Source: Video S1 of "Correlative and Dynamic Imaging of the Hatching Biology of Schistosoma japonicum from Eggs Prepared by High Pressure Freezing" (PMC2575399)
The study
The authors film living eggs of the blood fluke Schistosoma japonicum and use electron microscopy and lectin labelling to study the egg, its envelopes and the larva (miracidium) before, during and after hatching.

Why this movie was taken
It is part of the basic description of hatching behaviour. Eggs (Chinese mainland, Anhui origin) were recovered from livers of infected mice, kept in PBS at 4°C, then moved to aged distilled water. Filming starts after the fresh water has activated larvae. Each mature egg holds a ciliated miracidium in a fluid-filled space (lacuna) containing vacuoles, surrounded by inner and outer envelopes and a shell. Empty shells lie in the background. Single panel, colour light microscopy on an inverted microscope at 100× magnification; no stain or fluorescent marker. Recorded in real time according to the methods; no clock or scale bar is visible, and many frames are repeats.

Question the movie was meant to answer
How do the larva, the shell and the other egg contents behave over time after exposure to fresh water?

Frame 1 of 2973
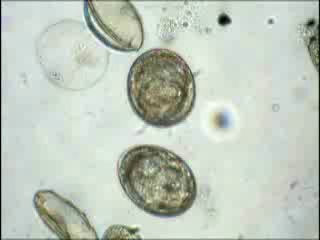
Two mature eggs sit side by side with their larvae still sealed inside, so this is the state before hatching. In each, a rigid, tanned-protein shell encloses the outer and inner envelopes, and within these the miracidium lies in the fluid and vacuoles of the lacuna. The shells look continuous, with no split. Granular tissue nearly fills both eggs, and in the lower one a paler rim separates the dark mass from the shell, probably envelope and lacunar fluid.

In schistosomes generally, the salt concentration of host tissue keeps the larva quiet; dilution in fresh water, helped by warmth and light, releases that block. The miracidium then moves by body-wall muscle and beating cilia, while water probably enters and raises internal pressure until the shell cracks. Larval pushing, osmotic swelling and secreted enzymes have all been proposed as the driving force, and watching which part moves or gives way first helps separate them.

Neighbouring empty shells are clear and gaping, consistent with earlier hatching, although damage during recovery from liver could also open them. A thin, transparent sac beside one may be a shed envelope or vacuole. The larvae are said to be already activated, but one frame cannot show movement.

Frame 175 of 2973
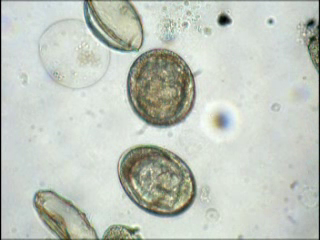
The larva in the lower egg is shifting inside a shell that has not yet yielded, so its contents move before the shell gives way. The dark tissue stays banked against one end, while the paler, lobed contents rearrange step by step. By the end, a clearer pocket has opened at the opposite end, where granular material lay before. Slow body-wall contractions by the miracidium, pushing lacunar fluid and vacuoles around it, would probably do this. A turn of the larva that brings other parts into focus could look similar, and cilia are not resolved here.

The upper egg's contents change much less, so the two larvae may differ in activity, although its dense granular contents could hide movement. Neither shell visibly widens, changes outline or cracks. That does not rule out osmotic pressure, since a stiff shell could hold rising pressure with little stretch, but it shows that these movements have not been enough to open it. The first frame is heavily compressed, so only the later changes are safe to read.

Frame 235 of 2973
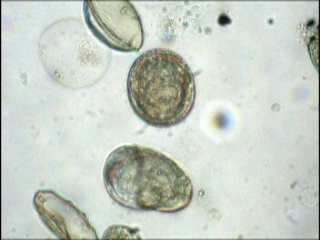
The shell of the lower egg gives way abruptly, and its contents expand out through the opening. Until just before this, the outline stays fixed and the contents barely shift. The egg then lengthens at the end where the dark tissue was banked, forming a pale, smooth-edged bulge. A dark band crosses the egg behind the bulge, and the margin is notched below; these are probably torn shell edges, although the crack itself is not resolved.

A sudden release after a quiet spell fits pressure stored in the lacuna by water entry, held by the stiff shell until it failed. A brief larval push could still have been the trigger. The bulge keeps a rounded border, so an envelope or vacuole membrane probably still holds the fluid, and the larva cannot be seen swimming free. Loose debris near the opposite end is displaced, consistent with recoil or outflow.

The upper egg stays sealed in the same water, so the trigger depends on each egg's own state.

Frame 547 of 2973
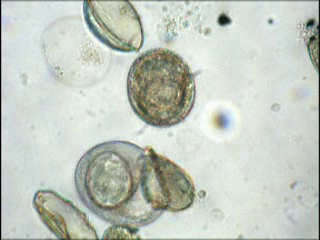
The larva leaves the shell but stays enclosed: a thin membrane swells out through the crack, and the rounded, granular body inside it, most likely the contracted miracidium, moves into the new space. The membrane expands quickly at first, then more gradually, while the body lies across the shell mouth and even draws back into it before crossing fully into the sac. Steady swelling suggests that stored pressure or continued water entry inflates the sac, whereas the back-and-forth movement suggests the larva's own muscles, although flowing fluid could also carry it.

The smooth border supports the earlier idea that an envelope or vacuole membrane survives the break. Clear pockets around the body are probably lacunar vacuoles. The stiff shell now gapes, but darker granular material still lies inside it, so the larva has come out ahead of some of the other egg contents. The similar transparent sac nearby is plausibly left from another hatching.

An elongated blur briefly crosses this egg, probably a free miracidium swimming out of focus rather than this larva. The upper egg remains sealed.

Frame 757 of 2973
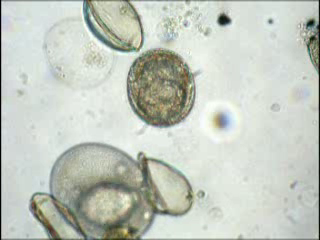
The miracidium shuttles between sac and shell until the last contents are drawn out and a clear, empty shell remains beside the sac. The larva first withdraws into the shell mouth, then twice comes out completely into the sac and goes back in, changing from blunt to angular to rounded as it crosses. Such reversals and changes of shape point to its own body-wall muscle more than to one-way outflow, though cilia remain unresolved. Vacuoles and granular material stay in the shell through all of this, so the larva's own passage does not empty it.

Release of the last portion is quick compared with this shuttling. The shell empties within about ten frames, the sac shifts away from its old position and presses on the open shell next to it. Larval pushing combined with membrane tension or pressure probably draws the contents out. The sac still touches the mouth of its shell, so it may remain attached there. Its border stays smooth, so the larva is out of its shell but not yet free. A small drifting sphere inside is probably a lacunar vacuole. The upper egg remains sealed, with only modest internal shifts.

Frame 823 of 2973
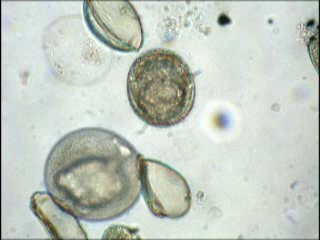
The miracidium is now vigorously active inside the intact sac, turning, travelling from side to side and repeatedly changing shape. It goes from rounded to tapered, to compact near the shell, then to an angular body with a narrow tip. Elongation and rounding without a shell mouth to squeeze it strengthen the case for its own body-wall muscle. The narrow end may be the anterior papilla, but its direction of travel is too variable to be sure. When the larva briefly comes into focus, its internal tissue shows, so it also moves in depth.

Small clear spheres, probably lacunar vacuoles, are carried around the sac, so the larva stirs the surrounding fluid, presumably with cilia as well as body movements; the cilia are not resolved.

The sac becomes rounder and shifts away from neighbouring debris without obvious swelling, and it still touches the empty shell. Its membrane resists this pushing, so leaving the shell and escaping the sac are separate steps. The upper egg remains sealed.

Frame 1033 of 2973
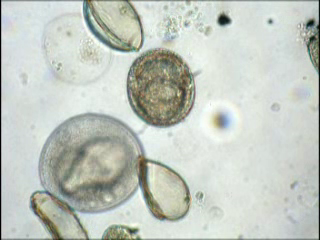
The sac keeps swelling while the miracidium tumbles inside it, so water is probably still entering across the membrane after the shell has been left behind. The sac widens gradually by a little under a tenth, with a smooth, unbroken margin, and shifts away from the neighbouring shell fragment. Water drawn in by solutes in the lacunar fluid would explain this slow growth; some flattening or a focus change could contribute. The swelling was not obvious earlier, but it now supports osmotic inflation continuing after the shell opened.

The larva turns from a round, probably end-on view to broad, pear-shaped and then elongated forms, its narrow end pointing in different directions. Body-wall muscle and ciliary swimming probably act together, and lacunar vacuoles change places around it. Neither the turning nor the swelling has yet broken the membrane, which seems to stretch rather than tear. The empty shell stays in contact with the sac, perhaps attached. The upper egg remains sealed.

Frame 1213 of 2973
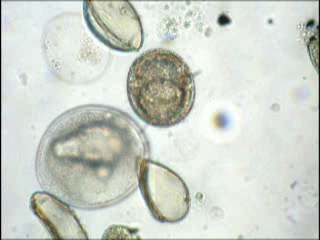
The miracidium keeps swimming and reshaping inside a sac that is still inflating, and neither process has yet broken the membrane. The sac widens by roughly another tenth and bulges toward the sealed egg, while the empty shell at its edge is nudged slightly. Continued growth in the same direction as before favours ongoing water entry, although flattening or tilting of the sac could add to it.

The larva goes from tapered to rounded, then to a clear pear shape, with its narrow end swinging from one side of the sac to another. When it comes into focus, a thin, continuous body outline encloses granular tissue, confirming that it is intact; some of the rounding may be an end-on view. Lacunar vacuoles gather beside it and then scatter, so its movements keep stirring the fluid.

The sac margin now shows a double contour more clearly, possibly two envelope layers separating, though optical fringing could mimic this. The upper egg remains sealed.

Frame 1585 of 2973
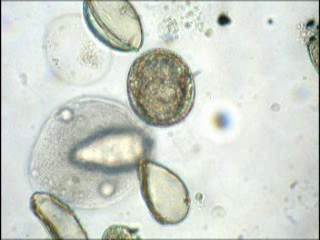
The miracidium keeps working against its sac, which grows by roughly another tenth, as continued water entry would predict. The larva rounds up, stretches into a long in-focus body, contracts again with a narrow tip (possibly the anterior papilla), then becomes tapered. Such changes fit alternating contraction of circular and longitudinal body-wall muscles, although tilt contributes.

A large, very thin-walled compartment becomes recognisable beside the larva early in the interval and reappears wherever the larva leaves room for it; at the very end the larva and focus hide it. It is probably a swollen lacunar vacuole or a separated inner membrane. Small vacuoles continue to be stirred around.

The sac margin becomes fainter. Between the empty shell and the sealed egg, its double border shrinks to a small dark patch, so the outer layer is probably thinning, puckering or torn there, although the sac does not collapse. The larva's blunt end finally presses against this region without escaping. Another miracidium, blurred and already free, swims past in open water. The upper egg stays sealed.

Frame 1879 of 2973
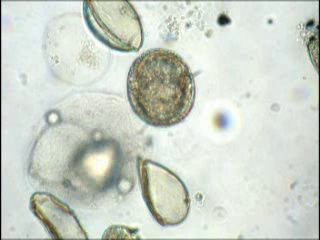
The miracidium fails to break out beside the empty shell and turns back into the sac, where it keeps swimming and reshaping. It first stretches with one end pressed near the shell mouth, then compacts against the far wall and pushes it outward, elongates again and finally looks short and rounded, partly perhaps from tilt. Several frames hold two overlapping images of its body, which shows how quickly it crosses the sac rather than that it bends.

A large, thin-walled compartment is visible through much of the interval. It shifts around the sac, is squeezed into an oval beside the elongated larva, then rounds out as the larva shortens. This flexible, fluid-filled body is probably a swollen lacunar vacuole, and it takes up some of the larva's push.

The outer sac grows little, and its margin becomes faint and ragged near the shell, where small fragments cling. Thinning or a small leak there is possible, but no tear shows. The upper egg remains sealed; the boundary between its masses sharpens and blurs repeatedly, so no real movement inside it can be claimed.

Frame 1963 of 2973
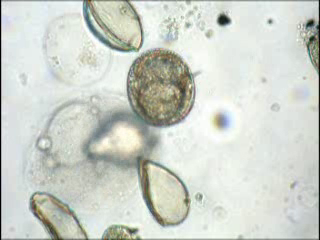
The miracidium is still trapped but explores the whole sac, returning repeatedly to the gap between the empty shell and the sealed egg. It presses there, swings back across the large compartment, elongates into a pear shape, then rounds into a compact oval over the neighbouring open shell. Next it appears as a slim rod back at the gap and ends tapered there. Such quick changes between broad, compact and slender forms suggest strong body-wall contraction added to ciliary swimming, though tilt contributes.

In its pear-shaped view, a sharply focused outline surrounds granular tissue and a clearer narrow end, supporting but not proving that this end is the anterior papilla.

The large compartment moves toward the top of the sac and rounds up without bursting, as expected of a flexible, fluid-filled vacuole displaced by the larva. The outer membrane is hard to trace near the gap, so it may be weak or open there, but the larva does not pass beyond it. The upper egg stays sealed.

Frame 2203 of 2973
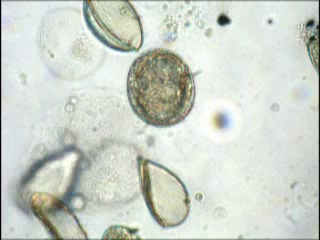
The miracidium is still patrolling the sac, but its pushing has shifted from the gap beside its old shell toward the opposite wall. It stands slender by the sealed egg, comes into focus there as a long, intact oval, crosses to the far side and rounds up, returns as an upright rod, then crosses again. It ends there tapered, its blunt end overlapping the neighbouring open shell and reaching past the sac's earlier edge. The larva has probably stretched the thin membrane outward; a breach is possible, but no tear or free swimming shows.

The large compartment swaps places with the larva, ending beside the empty shell without bursting or clearly swelling. This supports a loose, flexible vacuole displaced by larval movement and stirred fluid. The larva again failed to pass the gap, which weakens my suggestion that the membrane is open there.

The old sac nearby drifts slightly away, perhaps pushed by the occupied sac or carried by currents. The upper egg remains sealed.

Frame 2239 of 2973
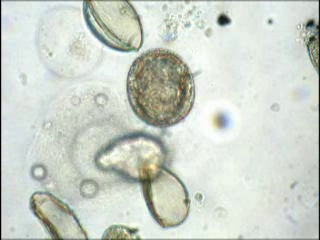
The miracidium pushes hard into the far wall, then turns back and circuits the sac to the opposite gap, so the membrane appears to give and recoil rather than tear. The larva first rounds up over the neighbouring open shell, perhaps contracting or seen end-on, then presses well beyond the sac's usual edge. It next stretches along that wall, passes the sealed egg as a spindle, and ends with its blunt end projecting over its own empty shell. Once it has left, a faint curved margin is again traceable on the far side, which weakens my suggestion of a breach there.

The fast swing across the sac after slower pressing probably combines ciliary swimming with body-wall contraction. The large compartment deforms and shifts inward without bursting, while small vacuoles are redistributed, as expected in stirred fluid.

The blunt end now reaches past the sac's former border at the gap. It may be stretching the membrane or starting to get through, but the membrane cannot be followed over it. The upper egg remains sealed.

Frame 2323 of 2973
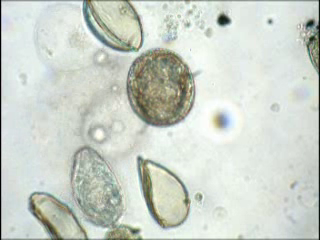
The miracidium turns back from the gap once more, but this circuit probably ends in its escape from the sac. It crosses to the far wall, returns as a slim rod, then drops to about the same focal level as the shells. From then on the sac's granular fluid no longer surrounds its lower body, and clear water seems to lie beside it, so it is probably passing through an opening in the lower wall. It swings back once against the compartment before moving away, and the tear itself is not visible.

Meanwhile it goes from pear-shaped to round to a long oval, consistent with body-wall muscle lengthening and shortening it, though tilt contributes. Its granular tissue sits inside a smooth outline, and several views show a clearer, shouldered tip, strengthening the case for an anterior papilla. A thin pale fringe along its sides could be the ciliary coat, or optical.

The larva ends with its broad end well beyond the sac's former border, while the sac's remains and the large compartment shift the other way, toward the sealed egg. The compartment stays intact, so the breach has not destroyed it. The upper egg remains sealed.

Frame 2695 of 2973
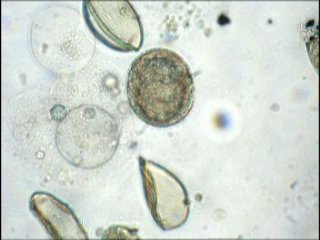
The miracidium swims away, so hatching of this egg is complete. At the start of the interval it curves past its own empty shell and leaves the field within about ten frames, far faster than any earlier net progress, which fits ciliary swimming once no membrane holds it. The tear in the sac is not visible, so muscular pushing, osmotic thinning and enzymatic weakening all remain possible causes. A blurred, free miracidium crosses open water soon afterwards; it could be this larva or another.

The large compartment outlasts the larva as a smooth, closed sphere. It drifts away from the sealed egg, then settles with little change in size, perhaps carried first by the larva's wake; clearer focus also reveals it. Its resemblance to the old sac nearby suggests that this too could be a persistent vacuole rather than a shed envelope. Granules and small vesicles lie around it among faint, irregular margins, probably spilled lacunar contents and collapsed envelope. The upper egg remains sealed.

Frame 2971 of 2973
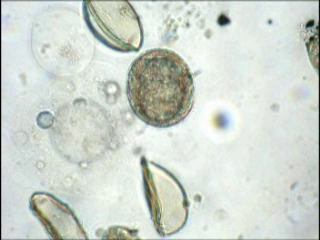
The hatched egg's remains now move only passively. The large compartment drifts slowly away from the sealed egg, by about an eighth of its diameter, without the reversals and squeezing seen while the larva was inside, which supports larval activity as their cause. Small vesicles shift together around its margin, and some move from within its outline to its edge, so they probably adhere to its surface as it rolls and tilts in a weak residual current. The empty shell also turns slightly and gradually.

A free miracidium streaks across the empty shell in a single brief pass, fast enough to blur. It could be the hatched larva or another, and the compartment does not visibly react.

The compartment keeps its diameter, so its membrane seems intact and near osmotic balance, unlike the inflating sac earlier. Its late blurring is probably loss of focus, since the old sac fades too, rather than breakdown.

The other mature egg stays sealed to the end, so shared fresh water did not make these eggs hatch together. Maturity, viability or shell strength may differ. In the hatched egg, shell rupture came first, and escape from the sac required a long second phase of larval activity.

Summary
A schistosome egg holds its miracidium under two barriers: a stiff shell and flexible inner membranes. In the lower egg, the contents shifted by frame 175 without visible shell stretching, then were nearly still. The shell split abruptly between frames 231 and 235, and a membrane-bound sac bulged out. The larva came fully into the sac and went back into the shell several times before the last contents left between about 741 and 751.

The sac kept inflating, from about frame 826 to 1585, by roughly a fifth in diameter, probably by osmotic water entry. Meanwhile the larva swam, lengthened and rounded up, probably using body-wall muscle and unresolved cilia. It pressed repeatedly on the sac near the shell mouth and on the opposite wall, while the sac margin faded, first next to the shell mouth. The larva probably escaped between about frames 2281 and 2323 and swam out of the field by 2336. A large closed compartment, small vesicles and the empty shell remained. Other, blurred free miracidia crossed the field (341, 1561); those at 2381 and 2876 could be this larva or others. The upper egg stayed sealed throughout. Frame repeats and the lack of a clock prevent reliable durations.

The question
The movie answers this partly. It clearly shows the order of events: contents move (to frame 175), the shell splits (231–235), larva and sac emerge (235–751), the larva remains active inside the enlarging sac (751 to about 2280), and it leaves the sac and swims away (about 2281–2336), leaving vacuole-like contents that then only drift. The shell opens suddenly, the membranes stretch and outlast it, and the larva is active throughout its confinement in the sac.

The movie does not show what starts the split, the moment the sac is breached, or which envelope forms the sac. In a S. mansoni egg, the larva was filmed rotating before the shell burst (PMC4931419); here the contents barely move just before rupture. The movie cannot separate osmotic, muscular and enzymatic forces. One of two mature eggs hatched, so variation is barely sampled.

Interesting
First, the sac inflated after the shell opened, so pressure stored before rupture does not fully explain it. A fifth more diameter would be close to a doubling of volume if the sac stayed round. Continued osmotic water entry is likely (moderately sure; flattening could contribute). Graded sucrose or salt added after rupture should slow or shrink it.

Second, the large compartment ended as a sphere about as wide as the intact egg's short axis, although it came from an egg that also held a larva. It was first recognisable around frame 1300 and kept its size from about 1581 onward. It therefore probably swelled, or formed from a membrane, after rupture, yet survived the larva's exit. I am fairly sure it persisted, but unsure of its identity; the similar old sac nearby, and a similar closed sphere left by another egg in the same study's Video S4, suggest this recurs. Lectin labelling of living sacs and correlative electron microscopy could identify the membrane.

Third, the neighbouring egg stayed sealed in the same water. Larval maturity, viability or shell strength may set each egg's threshold (the difference is certain, its cause speculative). Longer filming of many eggs, with viability staining and shell-stiffness measurements, could test this.

